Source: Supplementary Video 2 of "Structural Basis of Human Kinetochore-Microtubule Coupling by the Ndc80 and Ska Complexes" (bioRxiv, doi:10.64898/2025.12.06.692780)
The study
The authors use cryo-EM, biochemical assays and TIRF microscopy of purified proteins to study how the human Ndc80 complex (Ndc80C) and Ska complex (SkaC) bind microtubules, together and separately.

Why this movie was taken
It belongs to an in vitro depolymerization assay. Microtubules, apparently of porcine brain tubulin, are grown from surface-bound GMPCPP seeds; removing soluble tubulin then triggers shortening. Five rows, each with two single channels and a merge: Ndc80C with GDP microtubule; SkaC-6D with GDP microtubule; SkaC-6D-Delta with GDP microtubule; SkaC-6D with Ndc80C; SkaC-6D-Delta with Ndc80C. Ndc80C-eGFP (30 nM) is cyan, LD655-labelled SkaC (25 nM) magenta, GDP microtubule green; the last two rows have no microtubule channel. SkaC-6D carries six phosphomimetic substitutions in SKA3; Delta, apparently the paper's SkaC-6D_DEL, also lacks SKA3 residues 355-380. Arrows are not explained, but probably mark the microtubule end followed. Clocks run from 0 s to 9 s (6 s in the top row). Scale bar length not given.

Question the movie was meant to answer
Where are Ndc80C and the two SkaC versions, alone or together, as microtubules shorten?

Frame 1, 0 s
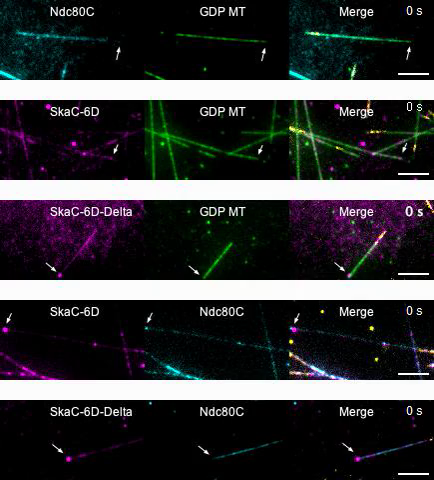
Human kinetochores must hold microtubule ends while those ends lose tubulin. Known work assigns most of the grip to Ndc80C, which binds the lattice through its CH-domain head and basic tail, and assigns Ska the task of helping it stay with shortening ends. CDK1 phosphorylation of SKA3 promotes Ska binding to Ndc80C, which the 6D substitutions presumably mimic. Here the GDP lattice, grown from stable GMPCPP seeds (probably the extra-channel segments in the merges), has lost its soluble tubulin supply, so once its protective cap is gone, protofilaments should peel outward. The test is whether each complex rides the retreating end, falls off, or stays on the remaining lattice.

At 0 s the microtubules are still long. Ndc80C alone coats the lattice weakly, without enrichment at the arrowed end. SkaC-6D alone is patchy along several microtubules, with at most a faint tip signal. SkaC-6D-Delta already forms a bright spot at its end, as do both Ska versions beside Ndc80C. Ndc80C lines those microtubules too, with a small end spot beside SkaC-6D but none obvious beside Delta. These Ska spots may be complexes already gathered by shortening, or pre-existing clusters or aggregates; only movement with the end will tell.

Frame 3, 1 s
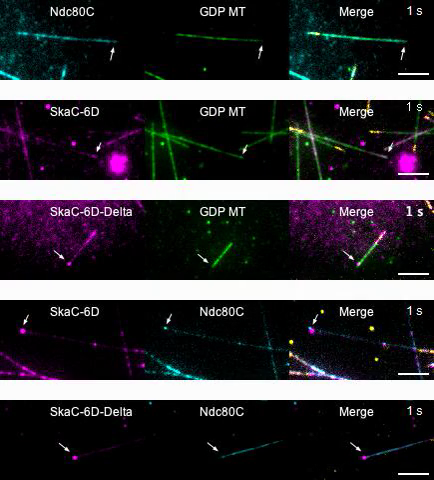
All five followed ends are retreating, and the Ska spots beside them retreat with the ends. This favours tip tracking over aggregates fixed to the glass, though a cluster carried by the end remains possible. SkaC-6D-Delta alone stays at its shortening tip, so in this example tracking requires neither Ndc80C nor SKA3 355-380. Its spot keeps roughly the same brightness while sweeping about half a bar of lattice, so arrivals and losses probably balance, or a fixed cluster is being carried. SkaC-6D alone keeps a fainter but distinct tip spot, about three times its own lattice signal, while its microtubule shortens comparably fast, so it follows this end too, though with less Ska.

Ndc80C alone still lines the lattice without a clear end spot as its end retreats only slightly. Beside SkaC-6D, however, a small Ndc80C spot moves with the Ska spot, consistent with Ska holding it at the tip; their slight offset could be sequential imaging. Beside Delta, Ska tracks, but Ndc80C remains a lattice coat without an obvious tip spot, hinting that the deleted segment couples the two. Ska probably tracks by repeatedly rebinding as protofilaments peel, or by gripping their curls; these frames cannot distinguish the two.

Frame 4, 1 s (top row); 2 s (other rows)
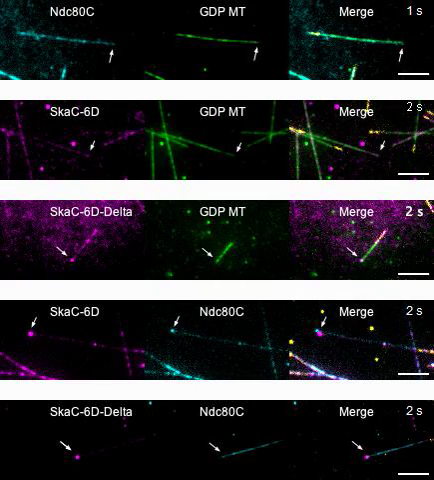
The ends keep retreating, and in three of the four Ska rows a bright Ska spot goes with them for a second step, which strengthens the case for processive tip tracking. SkaC-6D-Delta alone stays compact at its end. SkaC-6D alone is barely brighter at the tip than along the lattice, so it has lost much of its earlier tip signal despite brisk shortening.

Beside SkaC-6D, the Ndc80C spot again follows Ska while the end retreats about a quarter of the scale bar, so the two probably travel as one assembly. Ndc80C sits about as far outward of Ska as to one side. The cluster fixed on the lattice shows part of the sideways offset, so channel misregistration explains some of it. The outward part is what a moving end would give if Ndc80C were exposed before Ska. Beside Delta, the end retreats more slowly, and Ska stays at the tip while its lattice signal falls to about a quarter of the starting level. Ndc80C still only coats that lattice, at unchanged strength, so Ska is leaving the lattice or partly bleaching rather than the microtubule leaving focus. Ndc80C alone gathers no end spot, though its end has barely moved.

The Ska spots do not grow, and the Delta spot beside Ndc80C dims, so complexes are probably lost as fast as others arrive, or a preformed cluster is being carried.

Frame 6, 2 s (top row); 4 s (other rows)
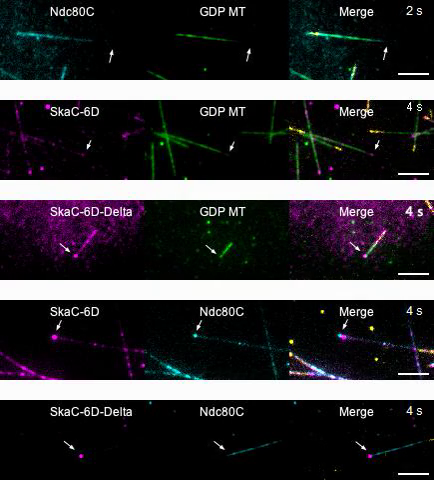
Ndc80C alone seems to lose its end: the visible tubulin pulls back by more than half a scale bar within about half a second, and Ndc80C fades with it to a tapered edge with no end spot. A heavily coated neighbour dims at the same moment, while lattice near the seed stays bright. Free microtubule stretches have therefore more likely lifted out of the TIRF field than disassembled, and this frame does not test whether Ndc80C can hold a fast-shortening end.

Beside SkaC-6D, shortening speeds up, to about three-quarters of a bar over 2 s, mostly in the second half, yet Ska and Ndc80C spots travel together, so coupling survives fast retreat. Ndc80C now lies about an eighth of a bar outward of Ska, just after the largest step, which supports sequential imaging of a moving end. A fainter cluster ahead stays put on the lattice.

SkaC-6D alone keeps a small, compact spot at the arrowed end, dim but about four times its thinning lattice signal, and brighter spots appear at the newly shortened ends of two neighbours. SkaC-6D can therefore reach shortening tips without Ndc80C, in amounts that vary between ends.

Delta still tracks in both rows on slowly shortening ends; beside it, Ndc80C still only coats the lattice, while Ska has become undetectable there.

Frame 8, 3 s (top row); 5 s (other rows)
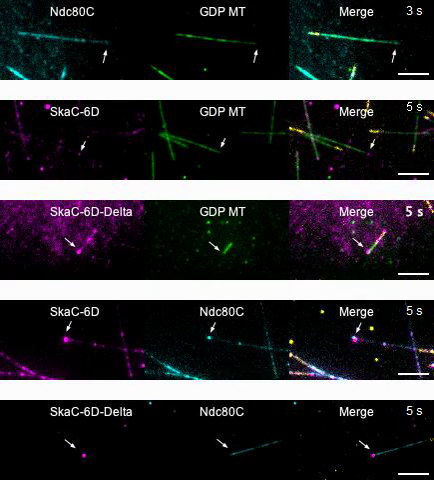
Ndc80C alone has not faced a fast-shortening end: its lattice and Ndc80C coat again extend about half a bar or more beyond the end visible at 2 s, and regrowth that fast without soluble tubulin is implausible. The free end has settled back into the TIRF field, as has its coated neighbour. Ndc80C shows at most a faint dot at the end.

Beside SkaC-6D, both complexes keep tracking, but the end now retreats at about half its previous pace, covering roughly 0.4 bar in the same number of exposures. The lengthwise offset between the two spots falls with it, to about a third, as expected if the channels are exposed one after the other. The Ndc80C spot has become brighter than at 1 s, while the cluster ahead stays put and does not brighten. The moving end may therefore be collecting Ndc80C from the lattice it sweeps, though a change in height above the glass could add to the rise.

SkaC-6D alone follows a neighbour's retreating end for about 0.4 bar but dims markedly, so tracking is possible while retention is leaky, perhaps with some bleaching. The arrowed end keeps only a trace.

Delta still tracks slowly shortening ends in both rows; Ndc80C beside it remains on the lattice.

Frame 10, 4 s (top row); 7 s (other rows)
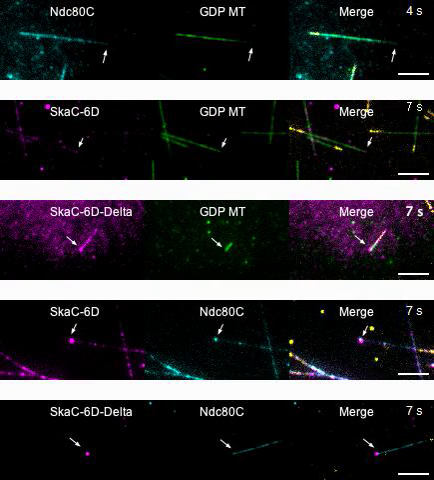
Shortening has slowed beside SkaC-6D, to about 0.2 bar over 2 s, and Ska and Ndc80C still move together. Their spots now nearly overlap, which again fits a lengthwise gap set by end speed and sequential imaging. Beside Delta, the end retreats at a broadly similar pace, about 0.1 bar over 2 s, with Ska at its tip while Ndc80C gains no end spot. Faster shortening therefore no longer readily explains the difference, strengthening the hint that SKA3 355-380 couples the complexes.

SkaC-6D alone fades from neighbouring lattice whose tubulin persists, while some surface spots stay bright; dissociation seems likelier than bleaching alone. Its arrowed end barely moves. Delta alone still follows slow shortening. Its tip spot has not dimmed, but Ska on the short stretch behind it has brightened, so the spot stands out less as the end nears the more heavily coated seed.

Ndc80C alone gathers no end spot on the followed microtubule as its distal lattice fades, possibly lifting again. The heavily coated neighbour loses its tubulin signal, yet a compact, bright Ndc80C patch remains about 0.4 bar inward of its former end. Ndc80C may be clustering at that retreating end, or the end may have lifted between exposures of the two channels; the frame cannot separate these.

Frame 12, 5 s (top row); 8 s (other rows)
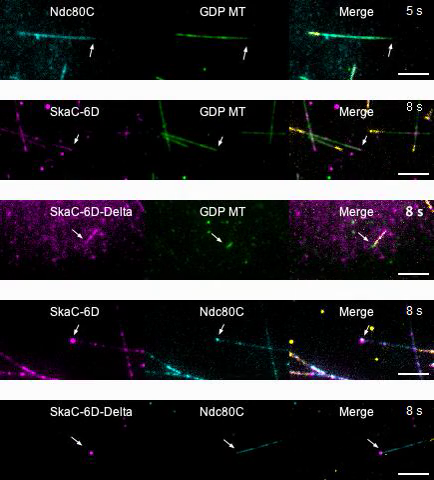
Beside Delta, the end has retreated about another 0.1 bar since 7 s, while the SkaC-6D/Ndc80C end nearly pauses. Ndc80C keeps its spot, although dimmer, under SkaC-6D and still gains none beside tip-tracking Delta. Speed therefore explains this difference even less well, although it remains one microtubule per condition.

Delta alone follows its end at first, then loses its compact spot between one exposure and the next as the GDP lattice shrinks almost to the seed. The remaining weak Ska mostly lines the seed, so tracking without Ndc80C ends here, probably by dissociation.

SkaC-6D signal returns along several microtubules, including the arrowed one, so bleaching cannot explain its earlier fading. Rebinding is one explanation and a brief focus change another. A neighbour loses roughly half a bar without a bright Ska tip.

Ndc80C alone forms no end spot and appears to stop short of the tubulin end. That end dims and reappears, consistent with swinging in the TIRF field, so its step-by-step shortening remains uncertain. The neighbour's tubulin also returns, as a short stub whose Ndc80C coat is bright at first and then faint. Part of its earlier disappearance was therefore lifting, although it has also shortened.

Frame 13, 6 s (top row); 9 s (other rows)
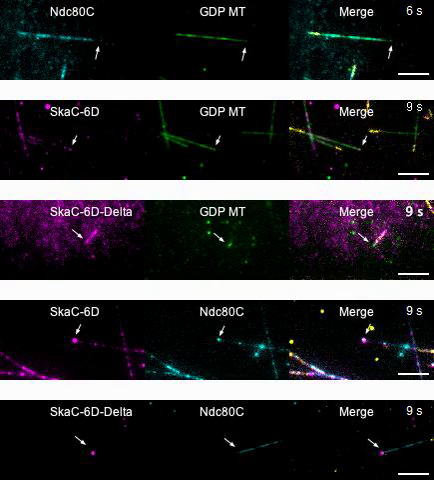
The SkaC-6D/Ndc80C end and the end carrying Delta beside Ndc80C now retreat equally slowly, about 0.05 bar in a second. Both Ska spots follow, but only SkaC-6D has an Ndc80C spot with it, about eight times brighter than the coat behind it. This matched pace makes speed a poor explanation and favours coupling through SKA3 355-380, though from one microtubule each. Two bright Ndc80C clusters, without matching Ska, appear near a microtubule crossing behind the SkaC-6D tip. They probably landed from solution, so bright Ndc80C spots need not involve Ska; the tip spot counts because it moved with Ska.

Delta alone now binds mainly the stable seed, while the remaining GDP stub dims without a Ska tip. It has therefore lost tip tracking but not microtubule binding.

SkaC-6D alone dims again as its lattice persists. The neighbour that was shortening without Ska has now retreated out of view, so tracking is inconsistent between ends. Ndc80C alone forms no clear end spot. Its end barely moves in this step, but it has retreated about 0.6 bar since 0 s, so slow shortening did not gather Ndc80C at the tip. Single human Ndc80 complexes likewise fail to follow shortening ends in earlier work (PMC5940359).

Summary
Loss of tubulin from GDP microtubules gives bound complexes a moving end: they can follow it or be lost with the lattice. From 0 s, SkaC-6D-Delta alone rode its end, then lost its compact spot at about 8 s as the GDP lattice neared the seed, which remained coated. SkaC-6D alone followed its arrowed end with only a weak, fluctuating spot, at times about four times its lattice signal and at times barely above it, and tracked inconsistently on neighbours. Beside Ndc80C, both Ska versions tracked for the full 9 s. Ndc80C accompanied SkaC-6D for over two scale bars, fastest before 4 s and slowly by the end. Beside Delta, Ndc80C remained on the lattice while Ska retreated about 0.8 bar.

With Ndc80C alone, the end retreated about 0.6 bar over 6 s, an average pace close to the Delta/Ndc80C end, without forming a clear tip spot. Slow tracking was therefore tested and not seen; fast tracking was not. Swinging or lifting of the end makes its step-by-step speeds unreliable. A heavily coated neighbour briefly showed a bright Ndc80C patch near its retreating end, so end clustering at high density cannot be excluded.

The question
Partly answered. Ndc80C alone, and beside Delta, stays mainly on the remaining lattice; beside SkaC-6D it also tracks the tip, typically five to ten times brighter there than on the lattice behind. Delta tracks without Ndc80C, so SKA3 355–380 is dispensable for tracking itself but probably needed to bring Ndc80C along. This agrees with earlier work in which single Ndc80 complexes do not follow shortening ends (PMC5940359), whereas Ska can and helps Ndc80 do so (PMC6927755). The 2, 5, 7 and 9 s frames show this contrast best; slow retreat from 7 to 9 s argues against speed as its cause. SkaC-6D alone is ambiguous. The movie follows one arrowed microtubule per condition, without replicate statistics, a bare-microtubule control or a non-phosphomimetic Ska, and the Ndc80C pairs lack a tubulin channel, so their ends are inferred.

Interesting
Shortening slows after the first seconds at the four Ska-bearing ends, only modestly beside Delta and Ndc80C, but not evidently with Ndc80C alone, whose end retreats slowly throughout. In another reconstitution Ndc80 alone stabilised ends above 3 nM, and Ska helped at lower Ndc80 (PMC13144512); at 30 nM here, Ndc80C could restrain its microtubules. Delta alone also slows without Ndc80C, so residual tubulin or lattice differences remain possible. I am moderately sure of the slowing, not its cause. Bare microtubules and an Ndc80C titration, with exact acquisition times, would test it.

Tracking Ska spots do not clearly grow while sweeping along the lattice, and the Delta spot beside Ndc80C dims. They may exchange or lose complexes, or be preformed clusters carried by the end. The Ndc80C spot beside SkaC-6D does brighten until about 5 s, which could be collection from the swept lattice. Display scaling and near-saturated Ska spots prevent counting. Calibrated intensities, sparse two-colour Ska and FRAP would distinguish these.

Beside Ndc80C, Delta fades from the lattice by 4 s but persists at the tip, whereas SkaC-6D remains on both. The tip may retain Delta longer, and SKA3 355–380 may support lattice retention through Ndc80C. Confidence is low, because focus and bleaching could contribute. Single-molecule dwell times on lattice and tip, with and without Ndc80C, would test it.

